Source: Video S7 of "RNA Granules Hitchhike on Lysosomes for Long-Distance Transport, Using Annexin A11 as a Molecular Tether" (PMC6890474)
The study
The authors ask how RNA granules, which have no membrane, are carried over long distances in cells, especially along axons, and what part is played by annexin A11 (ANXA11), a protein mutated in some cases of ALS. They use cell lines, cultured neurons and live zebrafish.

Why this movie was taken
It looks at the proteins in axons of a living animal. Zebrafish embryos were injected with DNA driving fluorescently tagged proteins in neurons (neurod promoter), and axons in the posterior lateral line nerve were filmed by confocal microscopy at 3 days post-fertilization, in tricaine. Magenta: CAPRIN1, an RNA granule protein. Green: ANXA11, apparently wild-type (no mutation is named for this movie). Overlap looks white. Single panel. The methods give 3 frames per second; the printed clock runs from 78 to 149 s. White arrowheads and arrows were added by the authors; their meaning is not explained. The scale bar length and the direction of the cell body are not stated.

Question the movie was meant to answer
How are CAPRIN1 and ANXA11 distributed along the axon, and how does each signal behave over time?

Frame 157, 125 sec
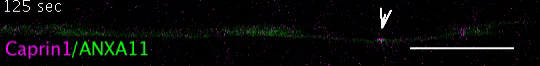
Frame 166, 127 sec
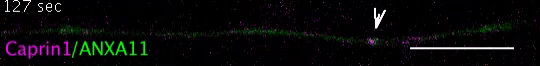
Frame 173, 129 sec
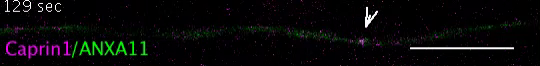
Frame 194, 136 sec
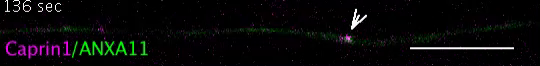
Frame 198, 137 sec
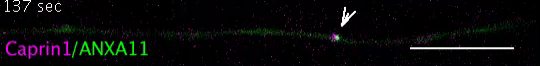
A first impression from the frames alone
Fast CAPRIN1 cargo moves without a visible ANXA11 spot and outruns the ANXA11-rich granule. Frames: the best-tracked oncoming CAPRIN1 cluster advances at nearly three times the granule's usual running speed, without a clear stop, and shows no ANXA11 spot above the shaft signal. The ANXA11-bearing granule moves slowly and in fits. Knowledge: an ANXA11 tether model predicts ANXA11 on transported granules. Inference: there may be two classes of CAPRIN1 cargo, one ANXA11-rich and slow and one ANXA11-poor and fast. The fast class might use another tether, need only a few ANXA11 molecules, or ride a smaller carrier with less drag. Detection is limited: fainter CAPRIN1 could go with ANXA11 lost in the diffuse pool, and a bundled axon expressing less ANXA11 is possible. Only one granule represents the rich class.

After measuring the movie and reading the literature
RNA cargo often moves without visible annexin A11
In one zebrafish nerve movie, 15 of 23 automatically found fast runs of the RNA-granule protein CAPRIN1 carried little or no visible annexin A11, but this went with direction of travel and not with speed, which agrees with counts the paper already plots.

Two tests the interpretation needs cannot be run: a lysosome marker in the same axon, and removal of ANXA11. A third, whether speed follows ANXA11 content, could be run and came out against it.

CAPRIN1 marks RNA granules; the paper proposes that ANXA11 ties them to moving lysosomes. The first reader saw CAPRIN1 spots without visible ANXA11 outrunning the marked ANXA11-rich granule. That is in the pixels. Kymographs show eight clear further tracks at 4.2-7.5 pixels per frame, against a running median of 2 for the granule. The oncoming cargo has an ANXA11/CAPRIN1 ratio of 0.06 (0.01-0.12), the granule 0.48-0.91, and 0.76 when equally dim. Seven of eight tracks have intervals below the granule's lowest segment; L2 does not. Five of eight do show a small green peak above null. Video compression can create part of it, so low ANXA11 is shown and absence is not.

I then detected CAPRIN1 runs without looking at ANXA11. Fifteen of 23 segments had a ratio below 0.2, but four had granule-range ratios while moving at 3.5-6.5 pixels per frame. Speed and ratio were unrelated (rho 0.09, p 0.67). What mattered was direction: 10 of 10 rightward segments were below 0.2, against 5 of 13 leftward (p 0.003; 9/9 against 4/10 after merging pieces, p 0.01). This contrast was found after the fact in one movie.

The source paper already plots it. In Fig. S7E, by my reading of the bars, all three markers occur on about 2% of anterograde lysosomes while about half carry CAPRIN1; retrograde values are about 16% and 38%. If rightward is anterograde, as in Fig. 7F, this clip agrees. Fig. 7G, made from this clip, contains magenta-only lines that the text passes over.

In the LAMP1 movie, 41 of 46 blind CAPRIN1 segments carried LAMP1 above local background, at similar speeds; five did not pass, and dense traffic allows some coincidence. So fast is the usual state of CAPRIN1 cargo in these two movies, and the featured granule is one slow exception. That the cargo in this movie rides lysosomes is inferred. ANXA11 below detection, untagged endogenous protein or a neighbouring axon would explain the poor tracks without another tether.

The nearest opened work beyond the source, on FMRP, also assigns ANXA11 to 'at least a pool' of granules. What is left as new is small: per-track ratios, and no sign that ANXA11 content sets speed.

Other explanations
1. Two speed classes set by ANXA11 content. About 5%. For: 1 of 1 strongly ANXA11-rich granule is slowest. Against: no speed-ratio relation in 23 segments; 4 segments with granule-range ratio move at 3.5-6.5 px/frame. The detector searched only 3-9 px/frame, so slow ANXA11-poor cargo was not sampled and the range is truncated.

2. Another tether, or no lysosome, for ANXA11-poor cargo. About 12%. For: ON's CI is 0.01-0.12. Against: ANXA11 below detection and untagged endogenous ANXA11 are unseen; 41/46 S6 segments carry LAMP1. Needs LAMP1 as third channel and ANXA11 knockdown: cannot be run here.

3. Neighbouring axons with less ANXA11. About 15%. For: mosaic expression; S6 shows two branches. Against: quantified embryos expressed both constructs in one cell; this clip is not named individually. Cannot be resolved here, and could also make the direction bias if few axons contribute.

4. Artefact. Below 5% for the low ratio of ON: injection, offset and matched-brightness tests pass. But compression and peak picking leave ratios of 0.1-0.3 ambiguous.

5. Drag from cargo size. Not favoured: bright S6 cargo (M 50-66) runs at 4.6-6.1 px/frame; not tested in S7 beyond one granule.

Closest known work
Nearest: PMC6890474 (source; passages and Figs 7, S1, S7 opened). Same preparation and clip; S7E implies ANXA11-negative CAPRIN1 carriers and their direction bias. Left as new: only the per-track ratio measurement, and no speed-ANXA11 relation in this clip.

PMC10625159 (passages opened): FMRP granules in mouse sensory axons move with lysosomes; Anxa11 depletion lowers FMRP-LAMP1 association, 'at least a pool' of granules. Same partial use of ANXA11; no per-granule speed by ANXA11 seen.

PMC12706091 (passages opened; abstract): ANXA7 couples TIA1 granules to dynein; different annexin and cargo.

PMC11928461 (passages opened): ANXA11 condensates on lysosomes; no ANXA11-poor axonal class in passages read.

PMC11156585 (reference list only; abstract): BORC loss depletes a subset of axonal mRNAs.

PMC9133736 (passages opened): TDP-43 granule speeds by mutant; ANXA11 only as possible adaptor.

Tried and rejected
Repeated frames: none. Channel offset: none within 12 px for ON. Brightness dependence: granule 0.76 at matched dimness. Compression bleed: floor 0.12 simulated; label colour and specks bleed too; off-axon noise 0.47 on tiny signal. Peak-picking bias: tested with smoothed paths and empty paths; L2 CI widens to 0.58 and L4, R1, R2 CIs include zero up to 0.21-0.30. Speed-ratio correlation: absent in 8 hand tracks and 23 blind segments. My earlier '9 of 9 S6 tracks carry LAMP1' was chosen by eye from both channels; replaced by 41 of 46 blind. Crossing: tracker snaps to the granule briefly, no lasting change. Granule ratio dip to 0.40-0.55 (frames 136-195) lies in the axon's dim dip; not interpreted. The direction contrast was noticed after measuring, segments are not fully independent, and merging was by hand. First script failed on an edge bug and was rerun.

